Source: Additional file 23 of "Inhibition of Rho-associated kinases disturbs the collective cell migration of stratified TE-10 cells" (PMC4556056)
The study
The authors grow TE-10 cells, a line from a human oesophageal squamous cell carcinoma, at high density in a silicone stencil on glass to make a multilayered sheet. They scrape away about half of it with a slide glass, film the remaining sheet, and test the roles of ROCK kinases and their upstream regulator RhoA using inhibitors and siRNAs.

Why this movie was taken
It belongs to the RhoA siRNA experiments. Cells were transfected with RhoA siRNA #2 (the methods give 100 nM). Green is H2B-GFP, a histone fusion that labels nuclei and chromatin; cell bodies and borders are not labelled. Single panel, widefield fluorescence; a separate file gives phase contrast. According to the methods, time-lapse images were taken every 15 or 30 min for 48 h, beginning 24 h after wounding; which interval applies here is not stated. The file contains repeated frames. No clock or scale bar.

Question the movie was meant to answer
How do cells at the wound edge and further back in the sheet move and stay arranged when RhoA is targeted by siRNA?

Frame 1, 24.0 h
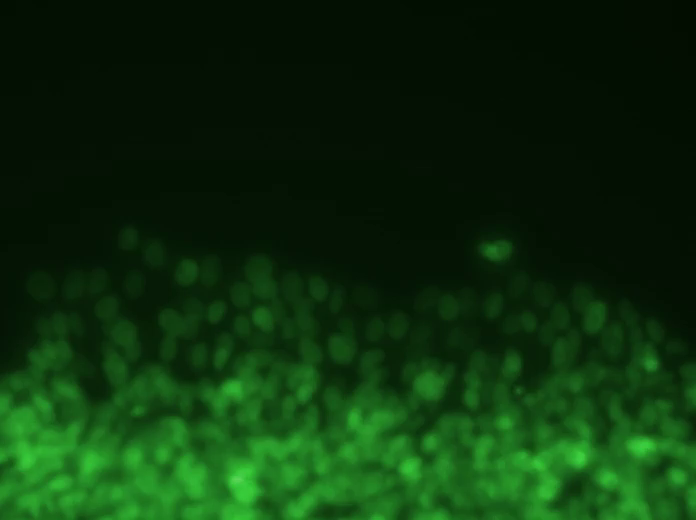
These TE-10 carcinoma cells form a stratified sheet that keeps cell-cell adhesions while invading the free glass left by scraping. In epithelial sheets generally, front cells extend Rac- and Arp2/3-driven lamellipodia and pull on the substrate, and followers stay coupled to them through cadherin junctions. RhoA, acting through ROCK, activates myosin II, which supplies the contractility that tensions junctions, retracts cell rears and can restrain protrusion at the edge. RhoA siRNA therefore asks whether cells still advance together and keep their neighbours when that input is lowered. H2B-GFP shows only nuclei, so protrusions, junctions and the extent of knockdown must be inferred or checked elsewhere.

A day after wounding, the sheet already has two zones. At the front, cells have thinned out into a band several rows deep, probably one layer thick, with separate, dim, rounded-to-oval nuclei and gaps between them. Behind, nuclei overlap into a bright, blurred mass, as expected where cells are stacked and light from several layers adds up. The margin is uneven, with a few nuclei leading on one side, yet nearly all remain in the group. One compact, bright, two-lobed chromatin mass lies ahead of the margin; it could be a detached dying cell or a dividing one, which later frames may settle.

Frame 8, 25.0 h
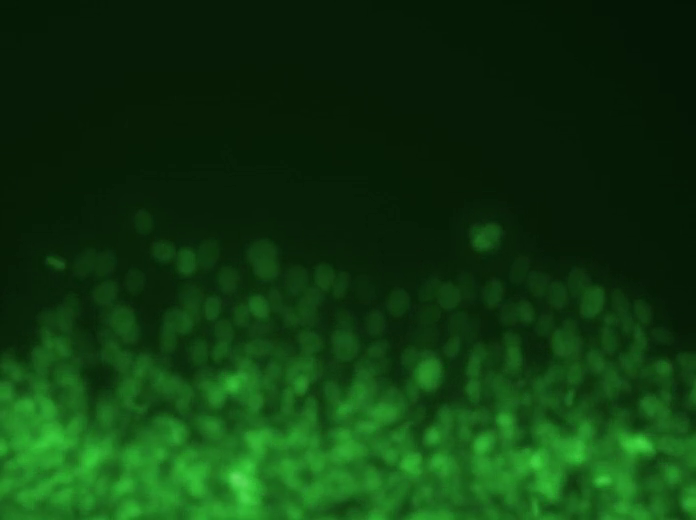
The sheet's front advances as a coordinated group while the stacked cells behind it barely move. Nuclei in the first several rows shift toward the free glass by roughly half a nuclear diameter, largely keeping their neighbours, whereas landmarks deep in the multilayer stay almost in place. The uneven leading cell stays just ahead without breaking away. This fits edge cells pulling on the glass and followers moving through retained junctions, with the thin zone lengthening, though neither traction nor junctions are visible here.

At one end of the margin, a dim interphase nucleus has been replaced by a compact, bright bar of chromatin, probably a metaphase plate seen edge-on. Front cells therefore seem able to enter mitosis while migrating. Its division would be informative, since cytokinesis normally needs RhoA.

The bright body ahead of the margin stays lobed, becomes rounder and moves forward slightly, but its lobes do not separate. That argues against anaphase; a multilobed nucleus or a dying, loosely attached cell remains possible.

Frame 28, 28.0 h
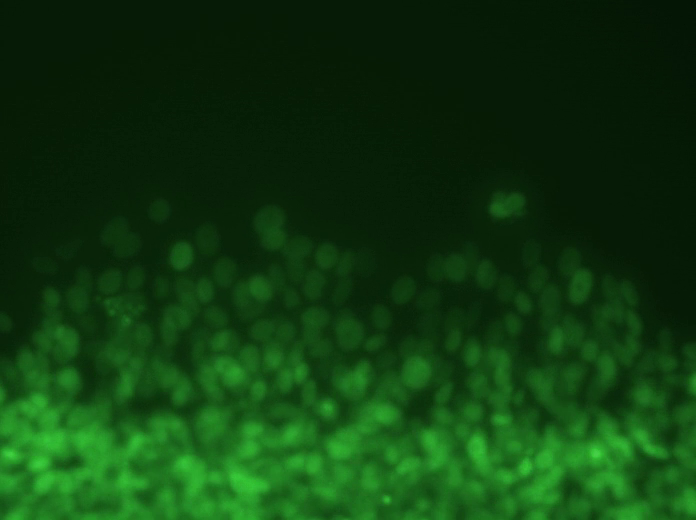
The front keeps advancing as a group, and the thin zone lengthens because cells also peel away from the multilayer behind it. Front nuclei have moved roughly one nuclear diameter forward with neighbours mostly preserved, while separate nuclei are now resolved deeper, where overlapping ones had blurred together.

The metaphase cell at the margin entered anaphase at about 26 h, when its plate became two parallel bars, and two faint, decondensed nuclei now lie there. The phase-contrast film of this field shows two rounded cells side by side at that moment, so this front cell also completed cytokinesis, perhaps through residual RhoA. A second leading cell, a few nuclei along the margin, condenses and divides at about 27 h, again into two cells. Paired bars also appeared further back, so chromosomes segregate in both zones.

A few rows behind the margin, a large nucleus has become a cluster of bright specks. Phase contrast shows a heap of refractile beads there rather than a rounded mitotic cell, so this is probably an apoptotic cell breaking up.

The lobed body persists and moves forward with the front. It lies in a flattened, granular cell, which favours a living multilobed or multinucleate cell over a dying one.

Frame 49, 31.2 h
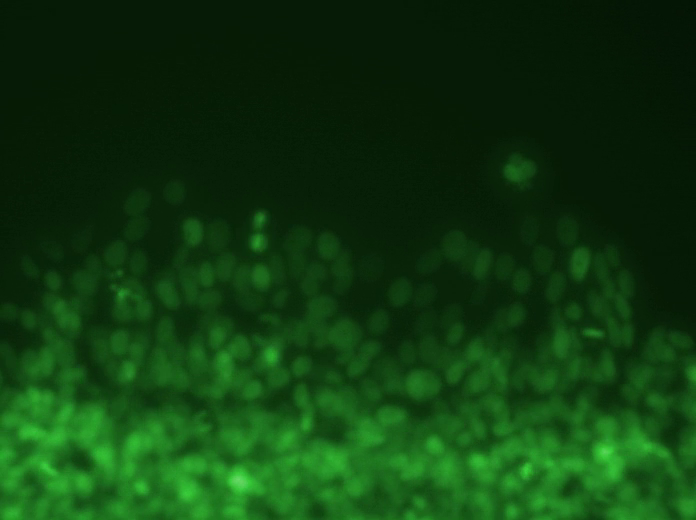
The sheet keeps lengthening from its front. Leading nuclei advance about another nuclear diameter with much of their order preserved, while a large nucleus midway back slips slightly rearward and the multilayer's edge hardly moves. Followers thus appear to move less with distance from the margin, as expected if front cells generate the pull, though traction is not visible.

Cells keep dividing throughout. In the middle rows a metaphase plate splits between about 29.1 and 29.7 h, and paired bars also appear in the multilayer. Another plate, behind the margin, is still unsplit after about 1.5 h.

Some cells are also lost. At the front, two overlapping nuclei give way abruptly to two compact, bright chromatin masses. The phase-contrast film of this field shows the cell bursting into blebs there, so this is apoptosis rather than anaphase. The speck cluster rearranges for over 3 h without forming a plate and remains a heap of refractile beads, which fits apoptotic fragments and not a delayed mitosis.

The lobed body now outpaces its neighbours. Its cell looks flat and spread in phase contrast, so it is probably a fast front cell crawling on the glass, not a loose one.

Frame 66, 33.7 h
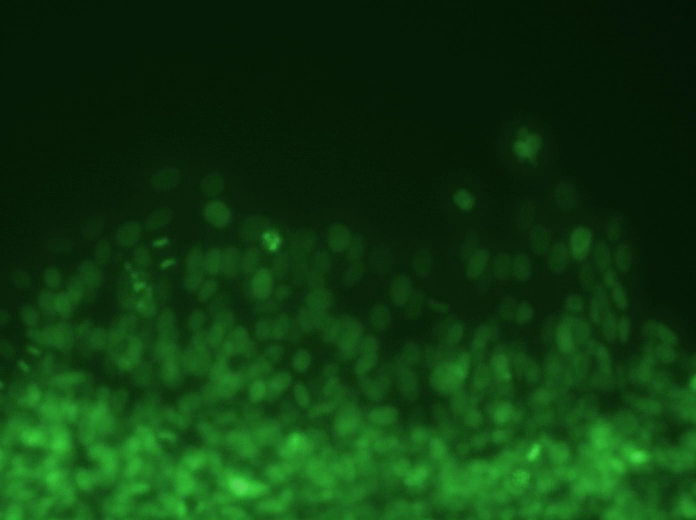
The front keeps extending from an almost stationary multilayer. On one flank, leading nuclei shift sideways as they advance up to one nuclear diameter, yet stay grouped. The lobed body now only keeps pace with nearby front nuclei.

The apoptotic cell at the front collapses: one of its two masses shrinks, the other becomes a ring, as when chromatin condenses against the nuclear envelope, and by 32.8 h they form one clumped body. In the phase-contrast film of this field it is a dark, blebbed remnant resting on the sheet.

Division remains active. The slow plate finally splits between 32.0 and 32.3 h, so its metaphase delay was not permanent. Three other plates split by the frame after they are clearly seen, suggesting that chromosome segregation is largely intact.

The speck cluster still forms no plate, as expected of fragments. A compact nucleus stands just ahead of the margin at 33.7 h. Half an hour earlier a nucleus with coarsening chromatin lay at the margin about one and a half diameters behind, and phase contrast now shows a spherical cell, so a front cell has probably rounded up for mitosis at the tip of its own protrusion.

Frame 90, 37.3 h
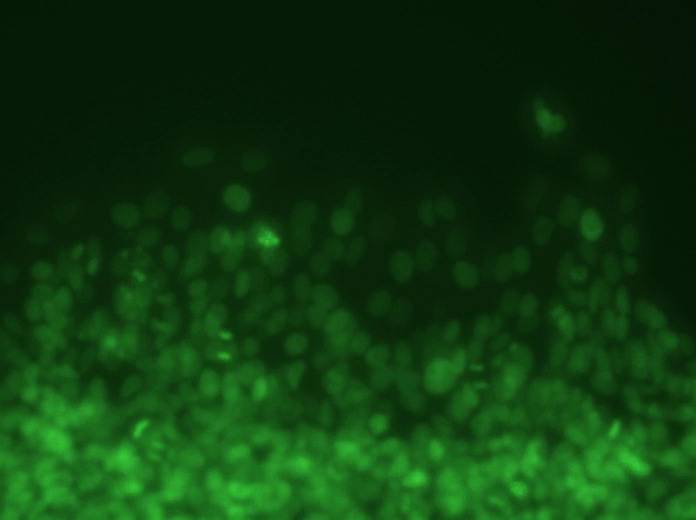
The front now advances unevenly. On both flanks, the leading nuclei move about one nuclear diameter forward, with a marked sideways drift in the same direction, while nuclei in the recess between them gain almost nothing. The large midway nucleus and the multilayer edge stay nearly still. Forward pull therefore probably differs along the margin, yet front cells remain grouped.

The rounded cell ahead of the margin divides: its chromatin is paired bars by 34.3 h, and its two daughter nuclei still sit side by side within the front. The phase-contrast film of this field shows two separate round cells at 34.3 h, which then flatten back into the sheet, so cytokinesis works here.

Metaphase length varies widely. One plate near the front splits within 0.6 h of being seen, whereas another in the middle rows holds from 34.3 to at least 36.7 h before splitting. Late chromosome attachment could prolong metaphase, but a RhoA link would need controls.

The clumped body barely moves while nearby living nuclei advance, and the speck cluster dims; both fit dead cells. The lobed body stretches but keeps pace with the flank, favouring a deformable, living nucleus.

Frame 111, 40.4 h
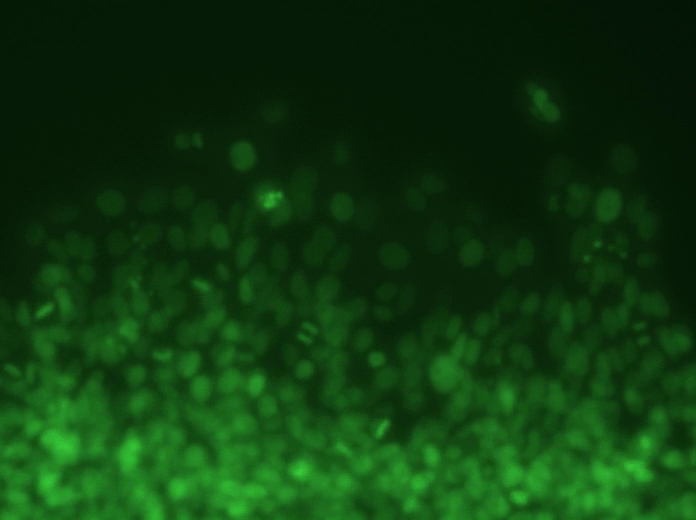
The front cells are still pulling the thin zone out, and the recess between the flanks has resumed advancing. Two leading nuclei move roughly 1.5 to 2 diameters forward and stay near their neighbours, recess nuclei gain a little under one, and the large midway nucleus stays put.

A leading cell shows what division costs a migrating cell. From about 39 h its nucleus compacts and stops advancing while its neighbour moves on, and by 40.4 h it has become two chromatin masses. The phase-contrast film of this field shows why: the spread, tapering cell has pulled in its protrusion and become a sphere by 39.4 h, and a furrow divides it at 40.4 h. Mitotic rounding, which generally weakens substrate adhesion, therefore explains the pause.

Two middle-row plates seen at 38.9 h split by 39.8 and 40.4 h, while one on a flank has not split after about 1.5 h. On the other flank, paired bars give way to small bright specks and refractile bodies, probably dying daughters.

The clumped body now advances about 1.5 diameters. It remains a dark, blebbed remnant in phase contrast, so the moving sheet is probably carrying a corpse forward.

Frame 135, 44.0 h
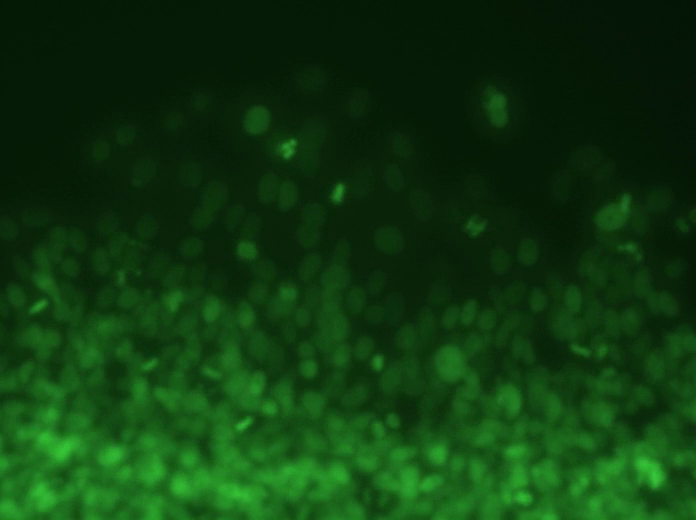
The front keeps spreading by migration, and division adds cells within it. On one flank and beside it, leading nuclei move roughly 1.5 to 2 diameters forward. The opposite flank fans out instead: its two leading nuclei shift sideways, away from the recess, and one slips back about 1.5 diameters, while only the lobed cell ahead of them drifts inward. The large midway nucleus hardly moves.

The leading cell in anaphase at 40.4 h leaves two nuclei that now lie over a diameter apart, and the phase-contrast film of this field shows two separate, respread cells. Another leading nucleus goes from interphase at 41.6 h to a plate at 42.2 h and anaphase by 42.8 h while still moving forward, so a mitotic pause is not general. It too is cleaved, into a dumbbell and then two cells. RhoA-dependent cytokinesis therefore proceeds in these cells, perhaps through residual RhoA.

Farther back in the front, a plate turns steeply between 43.4 and 44.0 h, probably through spindle rotation.

In the middle rows, three neighbouring plates split by 42.2 h, yet a fourth holds for about 3 h and the flank plate for about 5 h, suggesting prolonged metaphase in some cells, of unknown cause.

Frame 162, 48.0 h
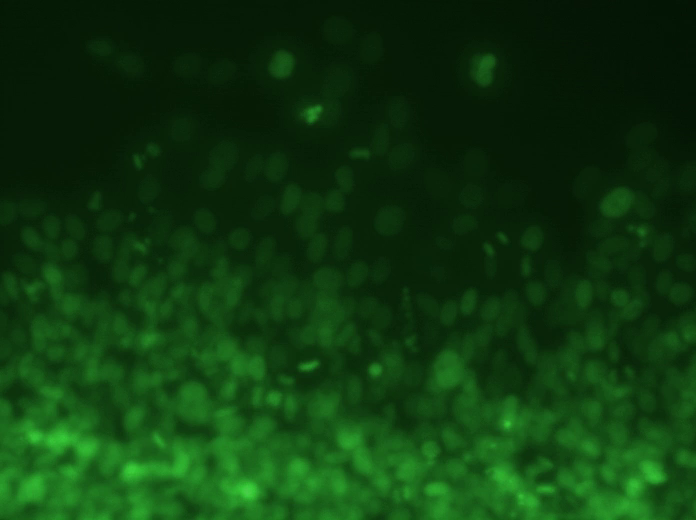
One flank's leading cells now outrun the cells behind them. Six neighbouring edge nuclei advance about 1.5 to 4 diameters in a largely preserved order, while nuclei behind gain less, leaving a nucleus-free band. The phase-contrast film of this field shows flattened cell bodies across much of that band and the outermost pair trailing a process back to the sheet, so the cells are stretched, not detached, although bare glass shows beneath the outermost tip. The opposite flank's lead nuclei shift outward, the recess gains under one diameter, and the large midway nucleus stays put.

In the band's rear, one nucleus condenses at 45.3 h, forms a plate and is in anaphase by 48.0 h with little advance, so mitosis adds to its lag. Another front cell goes from unaligned chromosomes to anaphase within 1.3 h, and the plate that turned splits by 44.6 h.

One middle-row cell holds Y-shaped chromatin from 45.5 to about 47.3 h, suggesting a tripolar spindle. The Y then breaks into several clumps around a centre, as in a multipolar anaphase, and by 48.0 h into a line of specks, so the cell probably died dividing. Extra centrosomes left by failed cytokinesis could cause this, but carcinoma cells often carry them anyway.

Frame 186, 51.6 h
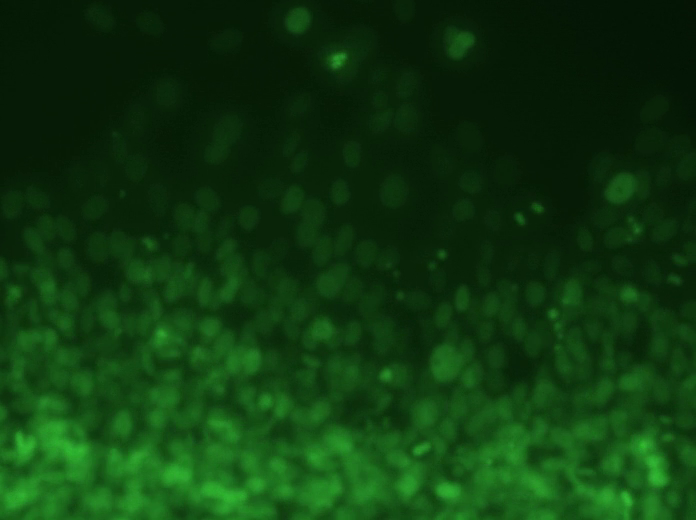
The leading cells are still tied to those behind them. Edge nuclei on the far-running flank advance a little over one diameter, and a nucleus across the bare band gains about as much, so the band stops widening. The phase-contrast film of this field shows flat cell bodies filling it.

Front cells keep dividing as they travel. One condenses by 49.2 h, forms a plate at 49.8 h and splits by 51.0 h. Nearby, the plate present at 48.0 h turns face-on, then separates by 49.5 h into two small daughters. These crowd against interphase neighbours, so the tight cluster of nuclei there by 51.6 h reflects one division rather than several. Near the recess, a nucleus still rounded at 51.0 h becomes two compact masses by 51.6 h. A middle-row plate splits by 49.2 h.

The strung-out specks scatter among refractile bodies, as apoptotic fragments would. Another speck string appears toward the opposite flank at 49.8 h, probably a second dying cell.

A chromatin ring appears at 51.0 h in the middle rows. Its spread cell rounds up over the next half hour while the ring closes into a compact mass, so this is probably a prometaphase rosette first seen pole-on.

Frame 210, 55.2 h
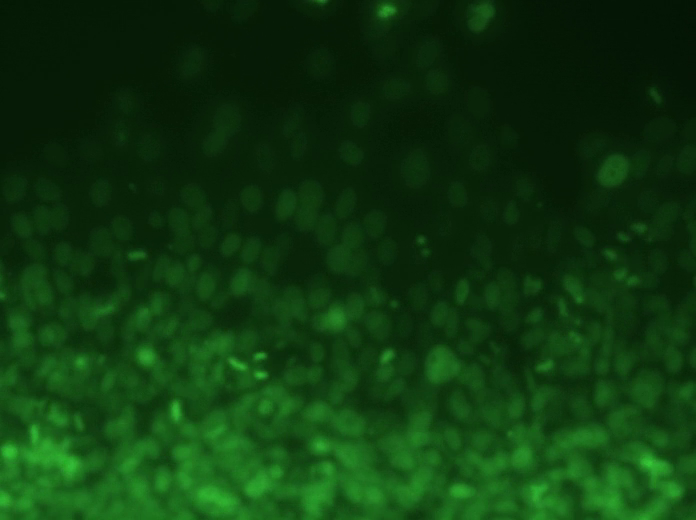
The sheet's leading cells are leaving the filmed area, while the large midway nucleus still holds its place, so the thin zone between them lengthens further. Near the far-running tip, nuclei advance about one diameter with a sideways drift, and the opposite flank's large bright nucleus gains less than one. The clumped body travels over two diameters, outpacing its neighbours. It is still a dark, blebbed remnant in the phase-contrast film of this field, so it is a corpse, now probably only loosely held on the sheet.

The two masses near the recess dim into faint nuclei by 52.8 h, as in telophase. The crowded nuclei around the earlier division spread apart as its daughters flatten.

The middle-row cell that showed the chromatin ring is fully round by 52.2 h and stays so, with condensed chromatin and no anaphase, through 55.2 h. It is larger than other mitotic cells here, so a polyploid cell arrested in mitosis is likely.

Most mitoses go faster. A multilayer plate splits by 52.8 h, and one of two adjacent middle-row figures splits by 55.2 h while its neighbour remains a plate. On the opposite flank, a leading nucleus condenses by 54.6 h and becomes a bar by 55.2 h, advancing little. Nearby short bars and specks mix possible divisions with dying cells.

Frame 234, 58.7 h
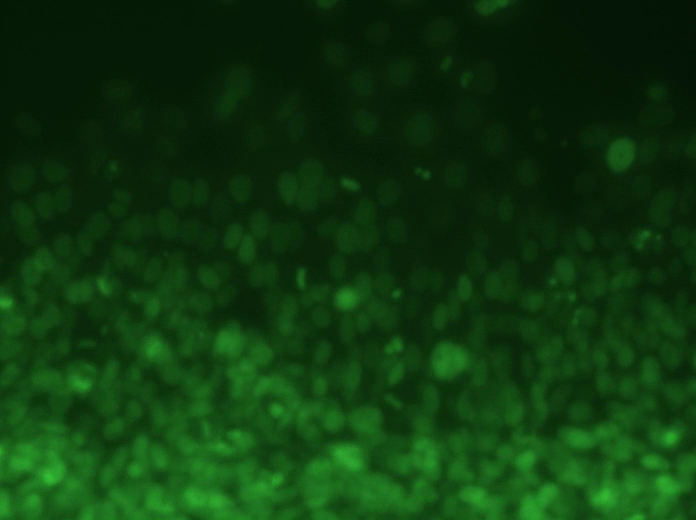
The stretching of the sheet continues, graded from front to rear. Leading nuclei move about one to two diameters toward the free glass, one reaching the edge of the filmed area. Rows farther back gain about half a diameter and the large midway nucleus less, as expected if pull is strongest near the margin. Neighbour order is mostly kept.

Front cells divide without halting this advance. One rounded nucleus at 56.9 h becomes a plate by 57.5 h, turns, and is in anaphase by 58.7 h; the phase-contrast film of this field shows two round daughters. On the flank opposite the large bright nucleus, two plates split by 56.9 and 58.1 h. In the middle rows, the plate left beside its divided neighbour splits by 56.3 h. Two cells do not follow: a blurred bar tilts for 3.5 h without separating, in a cell that stays spherical, and the large rounded cell keeps its condensed chromatin undivided. Most segregation therefore still proceeds, with prolonged mitosis in a few cells.

A pair of small specks jumps forward, covering over two diameters overall and outpacing nearby nuclei. It is a pair of small refractile bodies, so loose apoptotic debris. Short bars beside the large bright nucleus's flank give way to a speck cluster, favouring death there.

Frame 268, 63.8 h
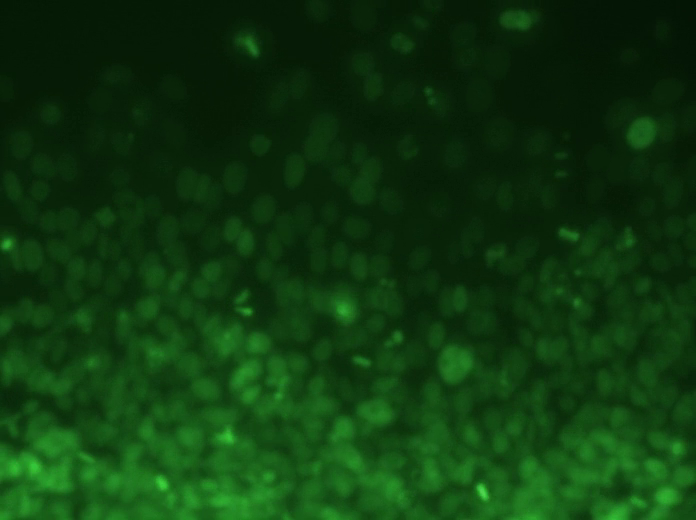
The sheet keeps stretching between its advancing front and slow rear. The flank's large bright nucleus advances nearly one diameter, paired nuclei behind the opposite flank gain about a quarter, and the large midway nucleus stays put. More separate nuclei appear at the multilayer's edge, so stacked cells are probably still spreading into the thin zone.

A large, two-lobed leading nucleus, probably a pair in one cell, gives way to bright Y-shaped chromatin between 62.9 and 63.8 h. In the phase-contrast film of this field the stretched cell has become a sphere wider than other mitotic cells, as expected of a binucleate or polyploid cell entering mitosis, perhaps with extra spindle poles.

Most other divisions look bipolar. Front and middle-row plates split by 60.4 and 59.6 h, and another front pair appears at 63.8 h. A body condensed from about 61.3 h at the multilayer's edge shows two bright pieces by 63.8 h, but no rounded cell surrounds them, so fragmentation is as likely as anaphase.

The large middle-row cell, rounded for about 11 h, shrinks at 63.4 h and breaks up, so it probably died in mitosis.

The lobed body at the tip drifts sideways and slightly backward. Its cell stays flat among bordering neighbours, so it is still part of the sheet. The speck pair again outruns nearby nuclei, as debris would.

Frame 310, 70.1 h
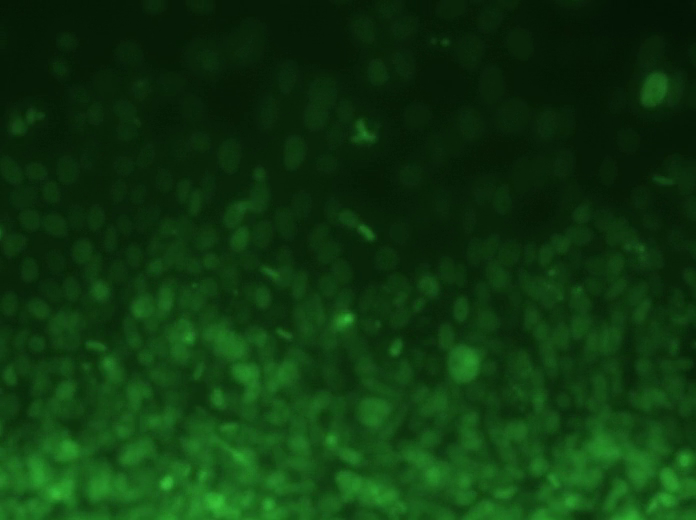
The sheet is still stretching from a slow rear, with frequent mitosis within the front. The flank's large bright nucleus advances about 1.5 diameters while the large midway nucleus only shifts slightly sideways. The lobed cell at the tip moves forward again and leaves the filmed area by 69.0 h, so its backward drift was temporary.

The Y-shaped figure separates into two masses by 64.8 h, and the phase-contrast film of this field shows daughter cells separating and respreading. Its arms therefore resolved into a roughly two-way division, as when extra poles cluster, though a third chromatin share cannot be excluded. At the front, two overlapping nuclei present until 69.0 h are replaced by a single Y by 70.1 h inside one rounded cell, so a binucleate cell has probably entered mitosis.

Most plates still split: two on the bright nucleus's flank by 64.8 and 65.9 h, and two middle-row neighbours by 68.0 and 69.0 h. The two bright pieces at the multilayer's edge collapse into shrinking specks, so that cell probably died. The bright two-lobed middle-row body that turns for hours is the refractile corpse of the large cell that rounded up and died, now loosely attached.

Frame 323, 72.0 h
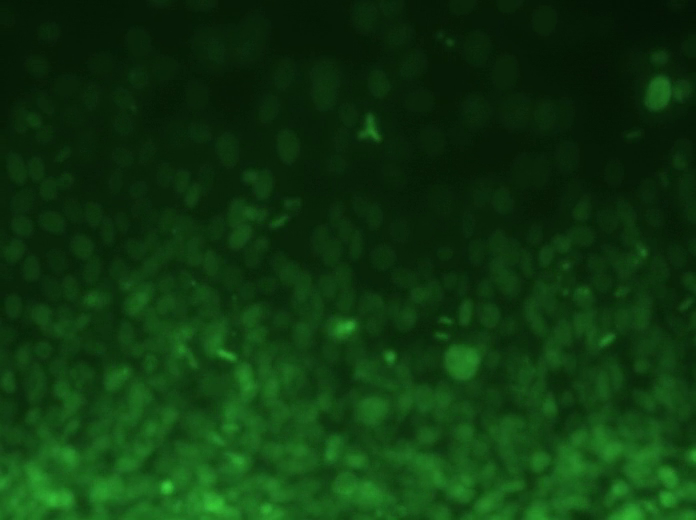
The sheet ends the movie still collective, with brisk bipolar division and one likely abnormal mitosis. The Y-shaped front figure sharpens into three arms meeting at a centre and stays unsplit from 70.1 to 72.0 h, in a cell that remains spherical in the phase-contrast film of this field. That favours chromosomes aligned between three spindle poles over a tilted plate, although poles are unlabelled and it has not segregated. Its two earlier nuclei suggest a binucleate cell, which would carry extra centrosomes. Failed, RhoA-dependent cytokinesis could have made it, but the study's negative-control film also shows a cell with several nuclei forming a Y and splitting three ways, so the carcinoma background is enough.

Elsewhere segregation is quick. A front plate seen at 70.7 h is paired bars by 71.1 h, with a deep cleavage furrow between its daughters. Two more on one flank split by 71.1 and 71.7 h, and a curved plate beside the large midway nucleus splits by 72.0 h. A middle-row plate still holds from 71.1 h.

Front nuclei gain only about a quarter diameter, and the large midway and bright flank nuclei barely move. Neighbour order persists, so lowered RhoA, if knockdown worked, did not scatter this sheet.

